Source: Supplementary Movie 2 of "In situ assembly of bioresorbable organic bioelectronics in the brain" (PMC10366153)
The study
The authors inject a water-dispersed conductive polymer (A5), mixed with a monomer (ETE-S) that is then electropolymerized, into the brains of living, anaesthetised adult zebrafish, and test its use as a soft electrode.

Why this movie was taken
It is a stimulation test in a live sagittal brain slice (300–400 µm), cut one day after injection from a Casper Tg(elav3:GCaMP6f) fish. Neurons express the calcium sensor GCaMP6f (green, brighter when calcium rises); unpolymerized ETE-S monomer can also fluoresce green. The paper describes the polymer as dark. A 10 µm tungsten microelectrode contacts the polymer directly. Three stimulations of 9 V, 9 V and 9 V (square-pulse trains) were given, each lasting 5 s and marked by a lightning symbol. A similar movie shows another fish. Single panel, 4x objective, 1 frame per second, played at 10x speed; no clock is visible in the first and last frames. Scale bar 500 µm. The movie was identified from its caption and file order.

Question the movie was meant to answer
Does the calcium signal in the slice change when voltage pulses are applied through the polymer, and if so, when and where?

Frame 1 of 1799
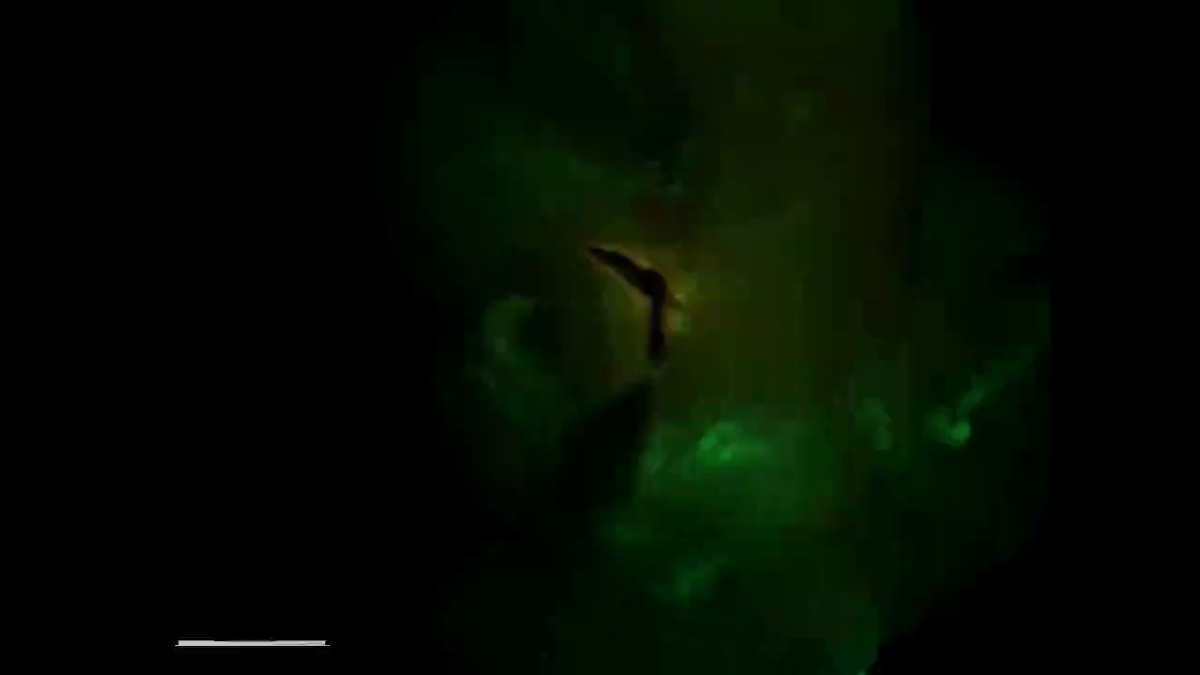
This slice keeps local brain circuits alive after their long-range inputs and outputs have been cut. Its neurons carry GCaMP6f under the elav3 promoter. When a neuron depolarizes, voltage-gated calcium channels open, calcium enters and the sensor brightens; pumps and exchangers then clear the calcium over seconds or less. The experiment asks whether pulses delivered through the polymer can depolarize nearby neurons, directly or by firing axons that carry excitation further across synapses.

The slice is at its pre-stimulus baseline, with no lightning symbol shown. The dark, bent strip, roughly half a millimetre long, is probably the injected polymer lying within the tissue. The broader dark wedge meeting its lower end is probably the shadow of the tungsten electrode, although a gap in the tissue could look similar. Sensor signal is dim across most of the slice, with brighter patches below the polymer and toward one edge. These may be regions with more labelled neurons or higher resting calcium, or cells injured by slicing that have taken up calcium. The faint rim along the strip could be leftover fluorescent ETE-S rather than active neurons. One frame cannot separate these, so only a rise timed to a pulse would point to an evoked response.

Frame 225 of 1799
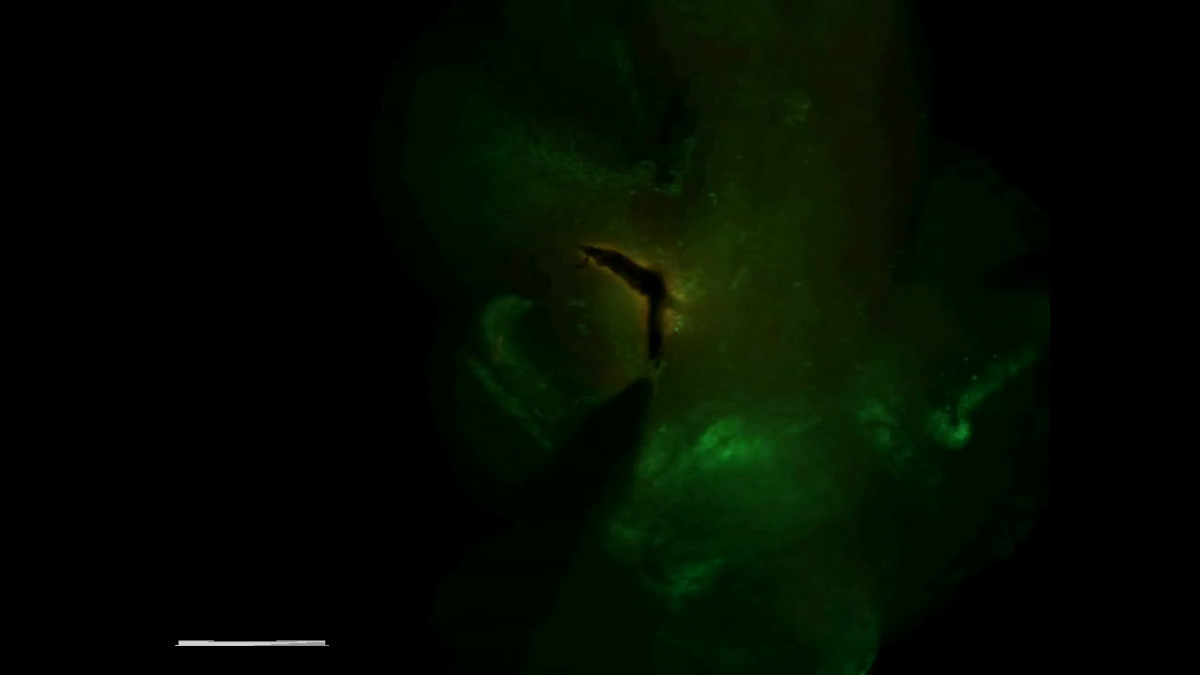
The slice stays at rest. No lightning symbol appears, and the GCaMP6f pattern holds steady, with no wave or lasting rise in calcium in the moments sampled. The crisper look compared with the first frame comes from image compression, not from neurons brightening.

This steadiness suggests that neurons are holding their resting calcium, with pumps and exchangers balancing any leak. It also argues against a slow spreading depolarization, which in other brain slices can sweep through stressed tissue. Brief or sparse firing could still be missed, because GCaMP6f signals fade quickly and low magnification blends many cells.

Small bright spots beside the polymer's bend persist without obvious flicker. They could be labelled cells with high resting or injury-raised calcium, or ETE-S deposits. The dark wedge now clearly tapers to a point at the polymer's lower end, making the electrode a more likely explanation than a tissue gap. Its apparent contact alone evokes no visible response.

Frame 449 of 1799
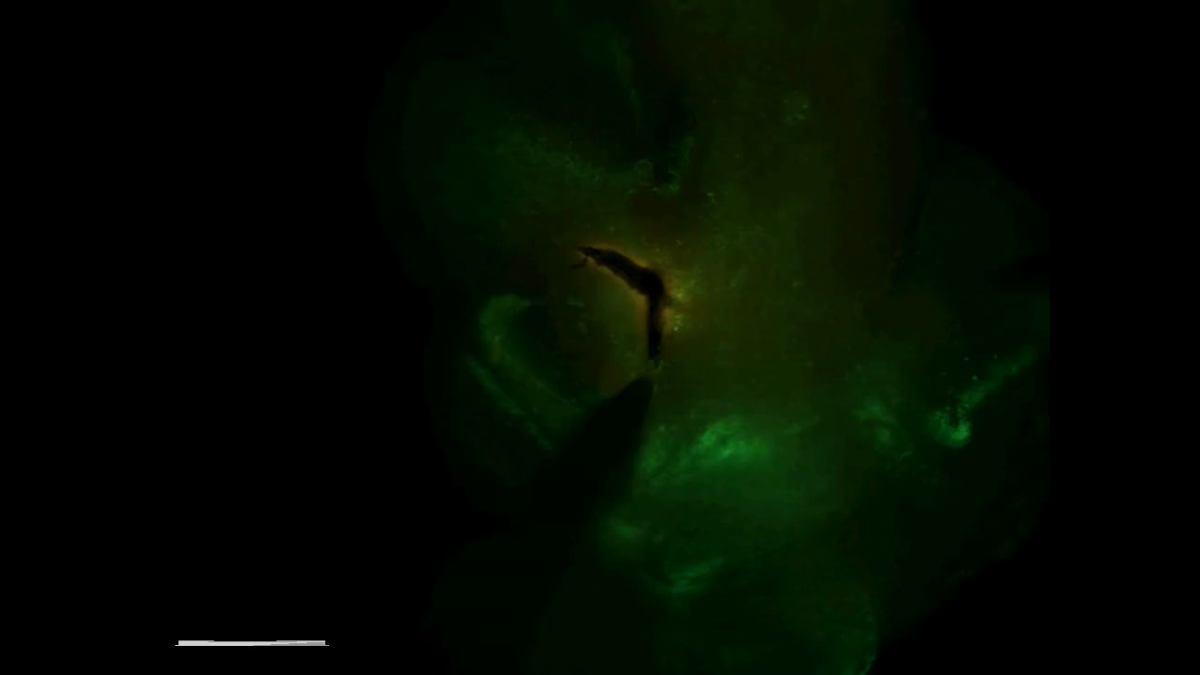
The slice's neurons still hold a steady resting calcium level. No lightning symbol appears, and the GCaMP6f signal neither rises beside the polymer nor spreads outward from it. The bright regions below the polymer and toward the slice edge keep their shape and extent. Any slight dimming is no larger than image variation or mild bleaching would produce, so it cannot be read as neurons quieting.

This longer calm makes worsening calcium overload from slicing damage less likely, since that would probably make bright regions grow or recruit neighbours. Cells injured earlier could still hold stable, high calcium. Dense labelling or fluorescent ETE-S would also stay constant, so the spots beside the bend remain unresolved.

The polymer and electrode tip keep their positions relative to the tissue, which provides a stable baseline. A brief response or a 5 s pulse could still fall between the sampled moments, so this interval does not show whether stimulation works.

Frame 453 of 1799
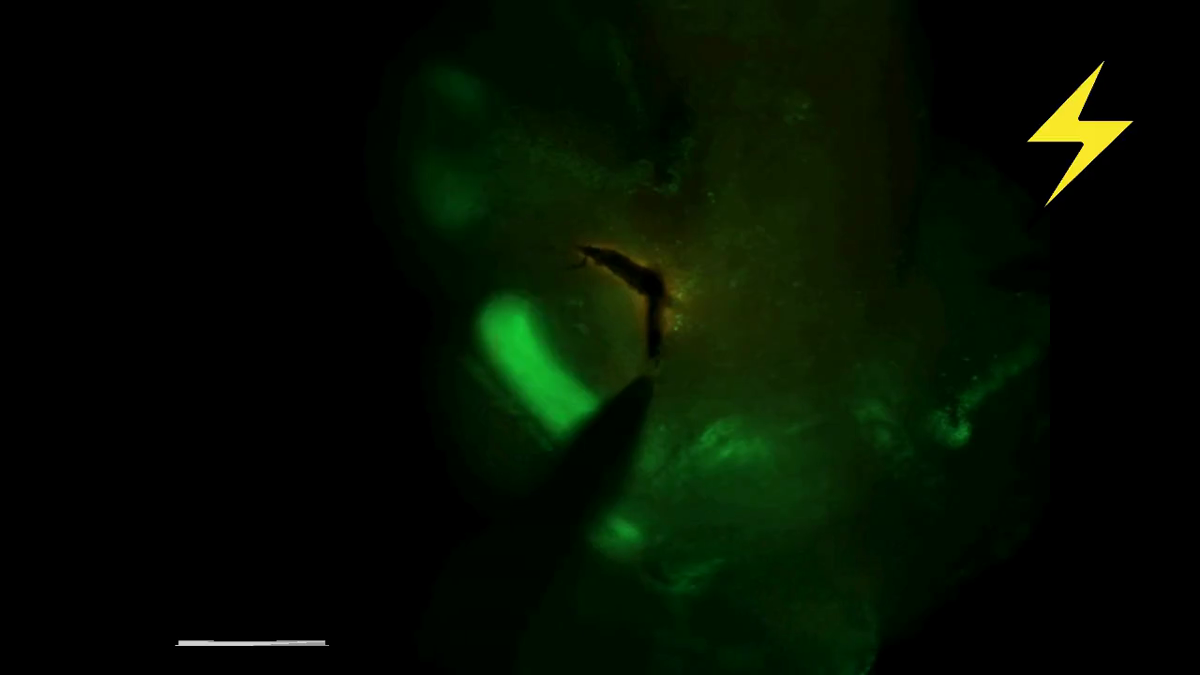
The first pulse train drives a strong calcium rise in a discrete population of neurons, the first evoked response in this movie. As the lightning symbol appears, GCaMP6f brightens in a curved cell band beside the electrode, first in the part nearest it. About three frames later the whole band is bright, a patch across the electrode has strengthened, and two fainter patches have appeared in the neighbouring lobe.

The sharp band edges suggest a densely packed neuronal layer, perhaps periventricular tectum or cerebellar granule cells. Pulses probably fire its cells or incoming axons, and calcium builds with repeated spikes. The delayed, weaker distant patches fit synaptic recruitment, though weak direct stimulation is possible.

Tissue bordering the polymer barely changes, so distance alone does not set the response; excitable fibres, cell density or local injury may matter. Current leaking from the electrode shaft could also contribute. The spots beside the bend stay constant, favouring ETE-S or unresponsive cells.

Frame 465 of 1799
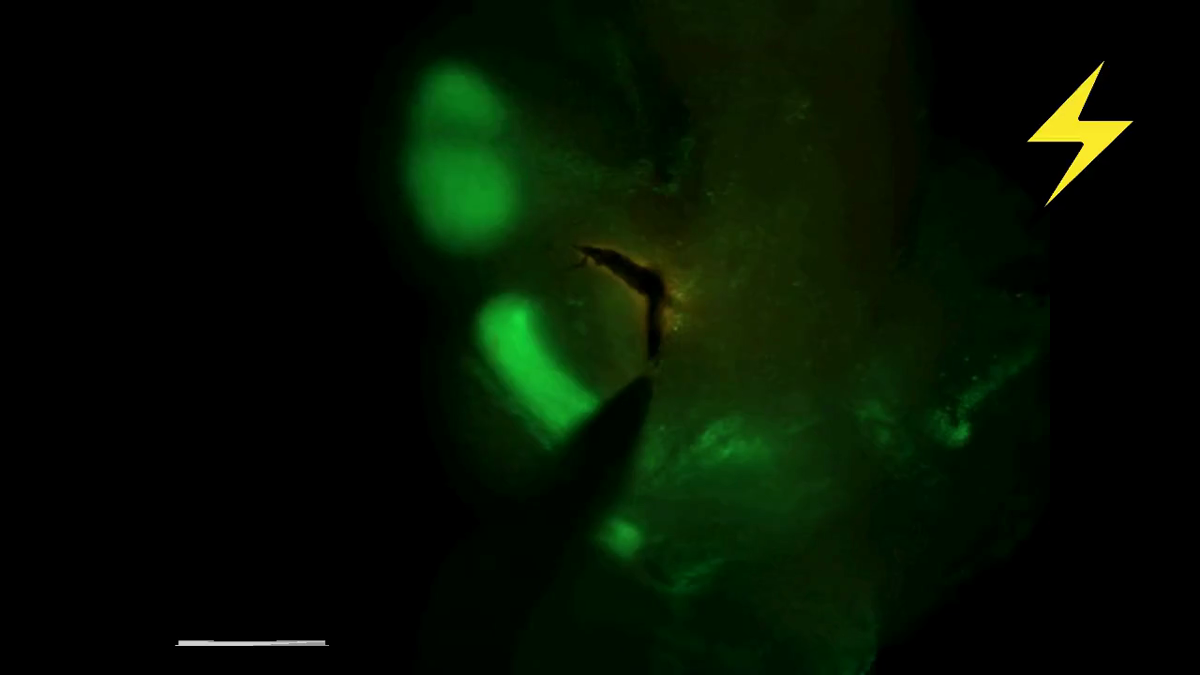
A second neuronal population in the neighbouring lobe is now joining the response, with calcium climbing steadily while the pulses continue. GCaMP6f brightens in both faint patches from frame to frame, and they widen toward each other and inward toward the polymer, although scattered light exaggerates the widening. The dim groove between them persists, suggesting two cell groups rising together. The band by the electrode was already near its peak and hardly changes, probably because calcium influx balances clearance or the sensor is close to its ceiling; the image itself is not clipped.

GCaMP6f responds faster than this ramp, so the climb probably reflects repeated firing and growing recruitment through recurrent synapses. Gradual direct drive of axons is also possible. The tissue between band and lobe stays dim, arguing against one continuous wave crossing it, though sparsely labelled axons could carry excitation unseen. Spreading depolarization confined within the lobe remains possible; its recovery after the pulses will help distinguish these.

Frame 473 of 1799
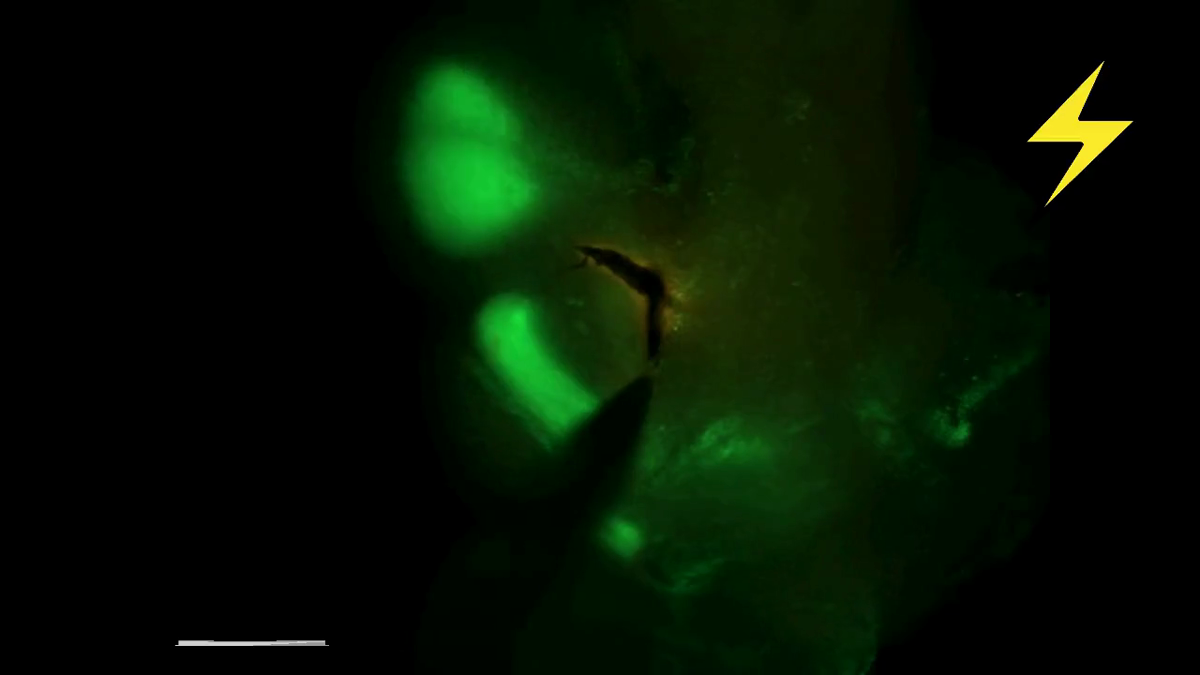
The neighbouring lobe's neurons have moved from partial to strong activation, with calcium nearly matching the band beside the electrode. GCaMP6f rises in step in the two outer groups, although the larger one is brighter. Their half-rise times differ by no more than about half a second across some 300 µm of outer lobe, which favours a shared direct or synaptic drive over a slow wave passing from one to the other. The brightest part now reaches inward to a blunt corner facing the polymer, while the lobe's outer edge stays put. The groove is filling in, probably from recruitment there plus scattered light.

Growth toward the polymer is the reverse of excitation creeping outward from it. It fits axons first driving the outer cells, which then recruit inner neighbours through recurrent synapses. A slow depolarization fed by potassium released from firing cells could look the same at this inner edge. The band holds its plateau, so its calcium is not yet clearing.

The lightning symbol has now been on for about 20-25 frames. One 5 s train spans 25-29 frames, so the file holds about five to six frames per second of real time, and the pulses are probably still running during this climb.

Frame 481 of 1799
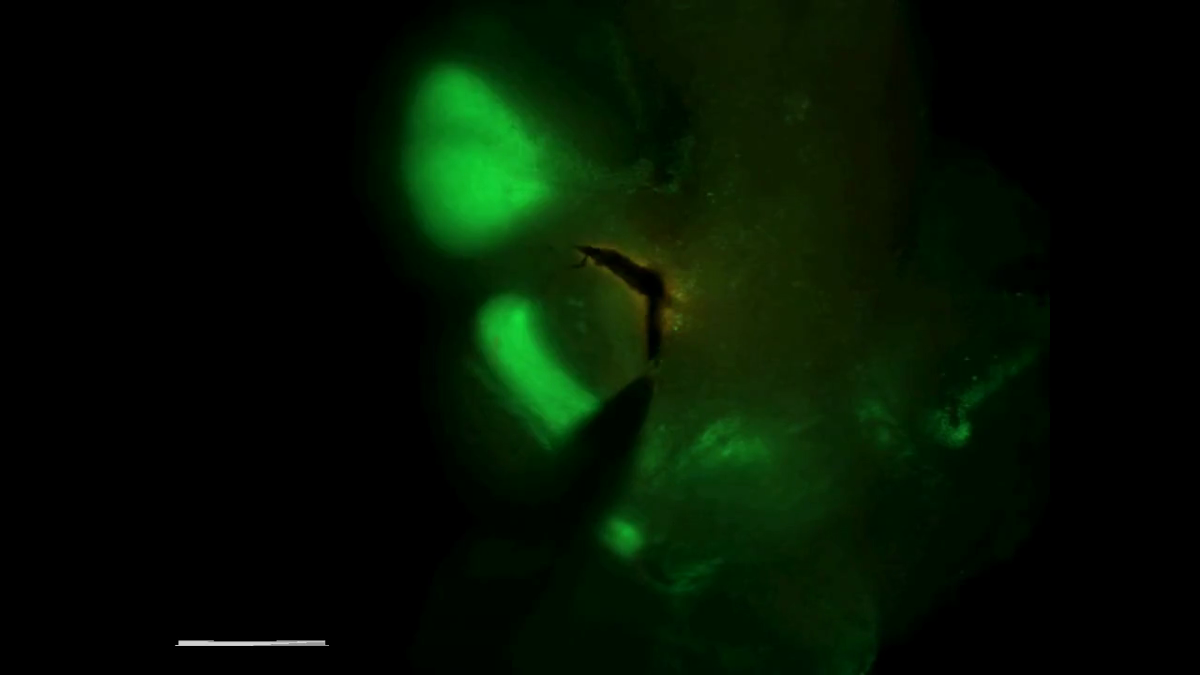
The neighbouring lobe keeps recruiting neurons even as the lightning symbol disappears, so its excitation now seems at least partly self-sustained. GCaMP6f fills the groove while the symbol is still on, merging the two cell groups into one nearly uniform wedge. After the symbol goes, the outer cells hold their level, but the inner flank keeps brightening toward the polymer. Recurrent synapses probably keep these cells firing, though potassium-driven depolarization or slow calcium release from internal stores could also contribute.

The band beside the electrode stays bright with almost no decay, so calcium entry still nearly matches clearance there, or sensor saturation hides an early fall. Tissue bordering the polymer and the far side of the slice barely change, so recruitment remains confined to particular cell groups.

This post-pulse period is only about a second, too short to judge recovery.

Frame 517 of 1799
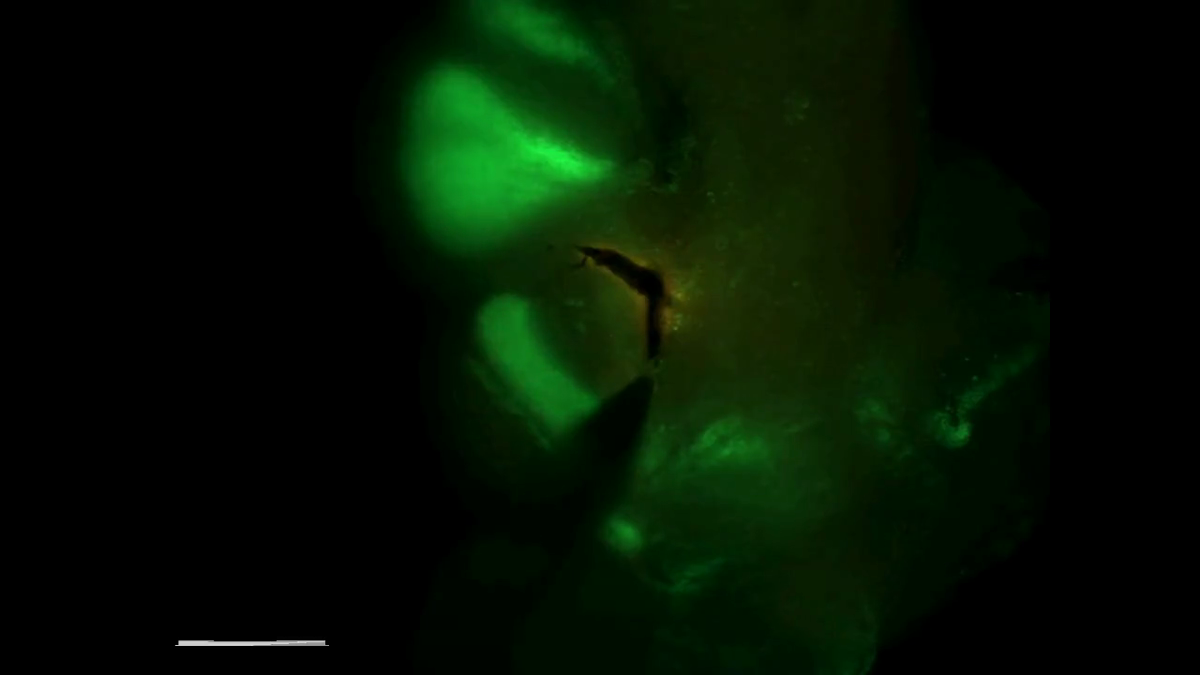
The excitation is now travelling as a slow front through the neighbouring lobe while the cells activated first begin to clear their calcium. GCaMP6f signal advances along the lobe's tapering inner neck, with its brightest cells near the leading tip and the body dimming behind it. A third population, a band beyond this lobe, also lights up progressively inward, well after the symbol vanished.

The front covers roughly 200 µm of neck in about 5 s, or about 40 µm/s (2-3 mm/min). That is far slower than axonal conduction and slower than seizure fronts in rat slices, which average about 0.5 mm/s (PMC8797236), but within the 1.7-9.2 mm/min reported for spreading depolarization (PMC9410770). A potassium- or glutamate-driven wave confined to dense cell layers therefore gains support for the neck, though slow synaptic recruitment remains possible. The outer lobe had filled much faster, and the third band is swept at roughly 150-180 µm/s, so one mechanism need not explain every population. The third band probably connects outside the field or in depth, since the gap stays dim.

The electrode-side band and the small patch fade gradually, more slowly than the sensor alone should, suggesting prolonged calcium entry or slow extrusion.

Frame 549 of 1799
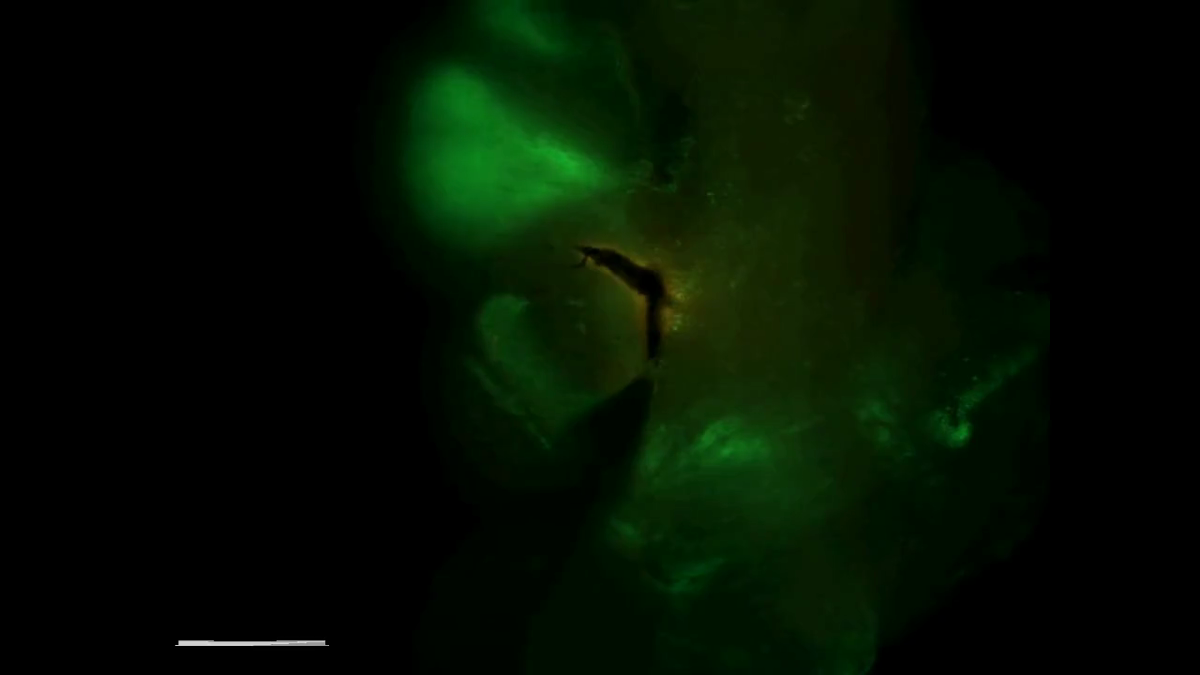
The excited neurons are now recovering as calcium clearance overtakes entry, but not simply in the order they were recruited. The electrode-side band, first to respond, loses most of its GCaMP6f signal, and the small patch across the electrode sinks almost into its surroundings. The neighbouring lobe's outer body, recruited next, stays well above rest and becomes the slowest to recover. Its neck and the third band lit up last, yet both are already falling faster than that body, so cells at the far reach of the spread are active for a shorter time. The bright front stalls at the end of the narrow neck and then fades there without crossing into the tissue beyond, perhaps because the dense, connected cell layer ends. The third band dims from its inner end, leaving mainly its outer part lit.

The band loses most of its signal within roughly 12-14 s of the symbol vanishing. Spreading depolarization in other brains usually lasts longer, up to minutes (PMC9410770), so this weakens that explanation and favours a prolonged, seizure-like afterdischarge, although a brief wave remains possible. The fall shows that most of the band's cells can still extrude calcium, which argues against lasting overload from the pulses. The patches below the polymer end near their pre-pulse level, so bleaching does not explain the decline.

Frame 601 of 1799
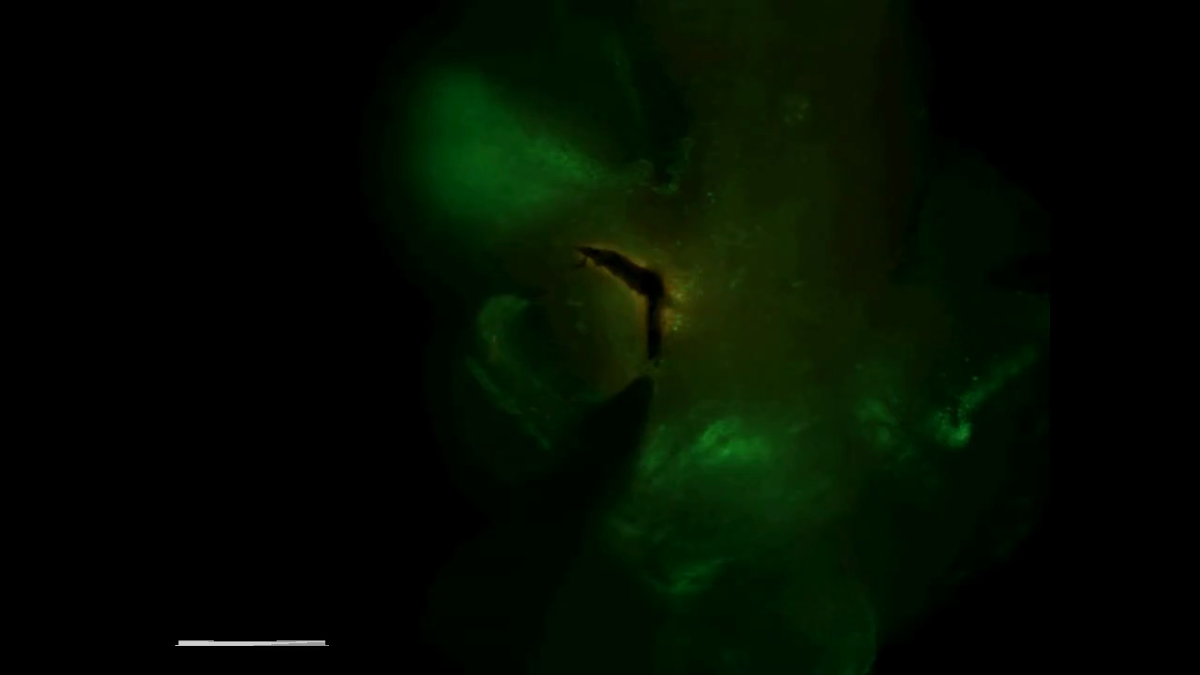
The lobe's neurons are now in a broad, slow recovery, with calcium clearance outpacing entry across the whole population and no new excitation appearing. GCaMP6f fades steadily through the lobe's body and more steeply in its neck, so the last-recruited cells lose their lead and the stalled front leaves no trace beyond. The third band sinks almost into the background, and the electrode-side band has nearly settled, showing its resting outlines again.

The lobe is still above rest about 20-25 s after the pulses. This fade is far slower than GCaMP6f's own decay, so it probably reflects residual firing, slow extrusion of a heavy calcium load, or repolarization after a depolarizing wave. The nearly steady patches below the polymer again argue against bleaching.

The slow speed of the front in the neck fits spreading depolarization, while the tens-of-seconds recovery would also fit an afterdischarge, so the two remain hard to separate.

